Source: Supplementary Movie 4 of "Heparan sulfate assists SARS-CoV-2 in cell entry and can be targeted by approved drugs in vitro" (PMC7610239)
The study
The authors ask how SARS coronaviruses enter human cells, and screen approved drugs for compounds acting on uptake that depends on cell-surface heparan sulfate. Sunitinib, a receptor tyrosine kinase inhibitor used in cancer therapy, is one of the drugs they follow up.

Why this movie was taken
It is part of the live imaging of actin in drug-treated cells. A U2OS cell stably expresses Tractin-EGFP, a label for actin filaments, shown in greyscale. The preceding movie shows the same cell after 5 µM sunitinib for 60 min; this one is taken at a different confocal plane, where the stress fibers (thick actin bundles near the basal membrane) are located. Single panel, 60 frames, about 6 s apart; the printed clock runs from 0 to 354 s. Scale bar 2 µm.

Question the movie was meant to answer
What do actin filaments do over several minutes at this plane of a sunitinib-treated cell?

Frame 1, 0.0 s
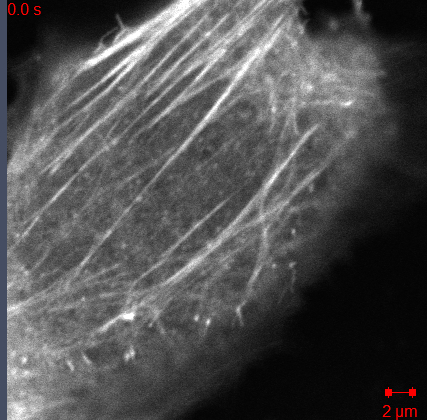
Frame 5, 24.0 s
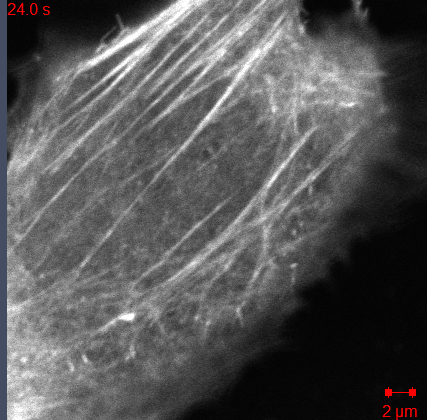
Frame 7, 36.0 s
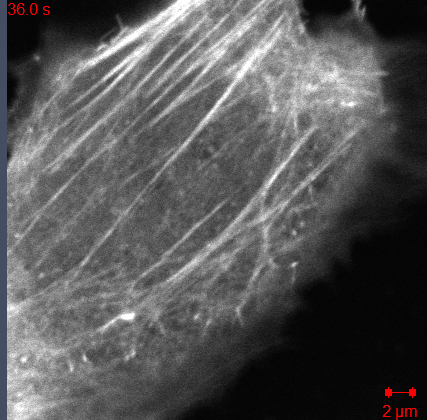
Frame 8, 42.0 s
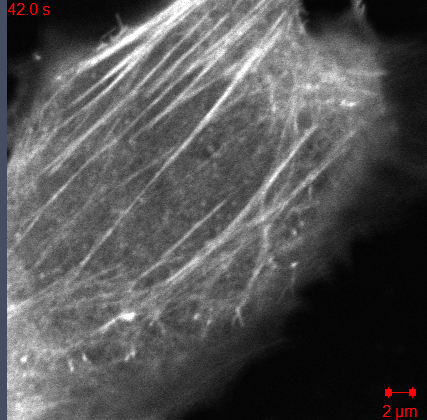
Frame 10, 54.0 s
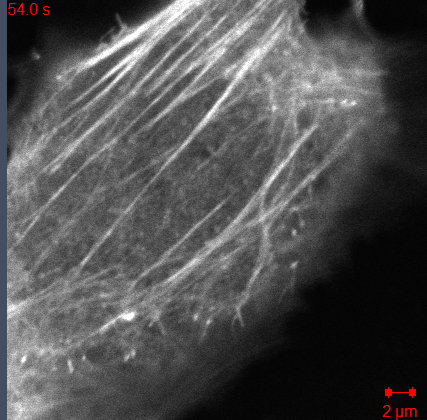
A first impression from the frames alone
A continuous thin bundle gives way to rows of discrete, roughly evenly spaced actin foci. Frames: until about 120 s the lobe holds a fairly continuous line with a bright outer tip. It becomes beaded by 138-156 s, and from about 222 s compact dots lie along nearly the same line. By 258-282 s a second row of dots lies roughly parallel above it. Neighbouring dots look about 0.7-0.9 µm apart, a rough reading from the contact sheets. At the end a few isolated dots remain in a dimmer mesh while large stress fibers a few µm away keep their form. Inference: a bundle may be breaking into nodes, perhaps at crosslinker-rich or adhesion-like sites, or foci may nucleate where it ran. A bundle-to-focus conversion would be a selective effect on thin bundles that a count of stress fibers would miss. Established: sunitinib is intrinsically fluorescent and accumulates in lysosomes, so some dots could be drug signal; their alignment with the earlier bundle argues against this but does not exclude it. Focal drift also contributes.

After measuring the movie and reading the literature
Beaded actin line partly fades, leaving dots
In one spot of one drug-treated human cell, part of a thin beaded actin line fades over six minutes, leaving a few dots, some of them where bright beads already sat.

First, the limits: this is one line in one cell, with no z-stack and no vehicle movie at this plane. None of the tests that would separate loss from movement out of focus, or show a drug effect, can be run.

The movie shows the lamellar lobe of a sunitinib-treated U2OS cell, where a thin actin line with a bright outer end runs toward the cell edge. The first reader saw it break into evenly spaced dots, with a second row above.

Part of that is there. The stretch at x=320-328 rises to 27.3 grey levels over its flanks at frame 25 and ends near 4; the bead at 316 disappears. Allowing for sideways movement, the weakest parts of the line still drop, 0.21 to 0.03. No duplicate frame, drift or bleaching explains it. But only 1 of 4 gaps is a clean loss. One falls partly because the bright tip moved outward, one fluctuates and returns, and one brightens as it becomes the rim of a growing vacuole-like body. My earlier pooled contrast (26.9 to 3.0 in gaps, beads steady at 40-46) used regions chosen afterwards.

The dots are mostly not new on the lower line. Five beads were visible within the first 21 frames; two, the tip and the one near 333, last as discrete dots, and the second becomes a streak across the line. The others vanish, dim or merge. Spacing is irregular: 2.54, 0.71 and 0.96 µm below, 0.83, 0.79 and 3.29 µm above. The main upper dot arises off any line and moves outward.

I favour local remodelling of a beaded bundle (about 0.4) over tilt or a change of lobe height (about 0.35) and chance arrival of the rods and dots common in movie 3 of this cell (about 0.2). The gaps correlate with stress-fiber sharpness (0.40-0.48), which speaks for focus; but upper-fiber sharpness recovers and the clean gap does not, and the lobe changes more than the stress-fiber area.

No clear second case appeared in five other movies, but the scan was insensitive.

The source reports filaments replaced by short segments and no polymerization at this plane, not this sequence. The nearest opened paper, PMC4714978, has beaded arcs and fiber disassembly in U2OS cells; PMC5708734 has basal actin nodes. What remains is one modest example of a known kind.

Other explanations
(a) Bundle tilt or change in lobe height, so that it leaves the plane and dots are its cross-sections or feet: about 0.35. FOR: flank haze and edge profile change; field sharpness dips mid-movie; gap contrast correlates with stress-fiber sharpness, r=0.40-0.48; the 336-340 gap fades and returns. AGAINST: upper stress-fiber sharpness recovers by frames 51-60 but the 320-328 gap does not; dots stay sharp.
(b) Independent actin foci or short rods, common in movie 3 of the same cell, arriving near the line by chance: about 0.2, and the better reading for the upper row. FOR: isotropic spots in movie 3 are 4.2-8.1 per 100 µm², here 1.9-2.6, untreated movie 1 0.4-1.4, though cells, planes and resolution differ; the 333 dot turns into a streak across the line. AGAINST for the lower row: positions traceable from early frames.
(c) Sunitinib autofluorescence in lysosomes: under 0.05; dots grow from actin beads, but there is no unlabelled control.
(d) Display, drift or bleaching artefact: under 0.03.
(e) Drug-specific conversion of thin bundles: cannot be tested.

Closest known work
Nearest, PMC4714978 (opened, passages): U2OS arcs and stress fibers carry periodic alpha-actinin/myosin II/calponin-3 foci, and non-contractile fibers are disassembled by ADF/cofilin. Same: a beaded thin bundle in U2OS and fiber disassembly. Different: no sunitinib; in the passages read I saw no actin beads outliving a bundle. What is left as new is one example of a few actin dots lasting after part of a line fades.
PMC7610239 (opened, source): short actin segments under sunitinib; no live line-to-dots sequence.
PMC5708734 (opened, passages): actin clusters acting as nodes of the cortical meshwork near the basal membrane. Different: NRK cells, mobile, tracked for tens of seconds, not remains of a bundle.
PMC5316839 (opened, passages): actin vortices, stars and asters in HeLa cortex; different geometry and state.
PMC7693753 (abstract opening only, not opened): netarsudil-induced stress-fiber disassembly.

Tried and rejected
The pooled gap and bead contrasts of a check were built from regions chosen after the kymograph and overstate the split; the single gaps and beads of a check are given instead. Isotropic-spot counts across movies are not a control, and in this movie the count does not rise (2.44 at start, 2.55 at end). The automated search missed the known line as a seed and its viewed hits were false. Fits at x=302 and some at 342 hit bounds or jumped to neighbouring dots. Movie 3 is at a different plane and the cell outline differs, so dots could not be matched. The first spot script failed.

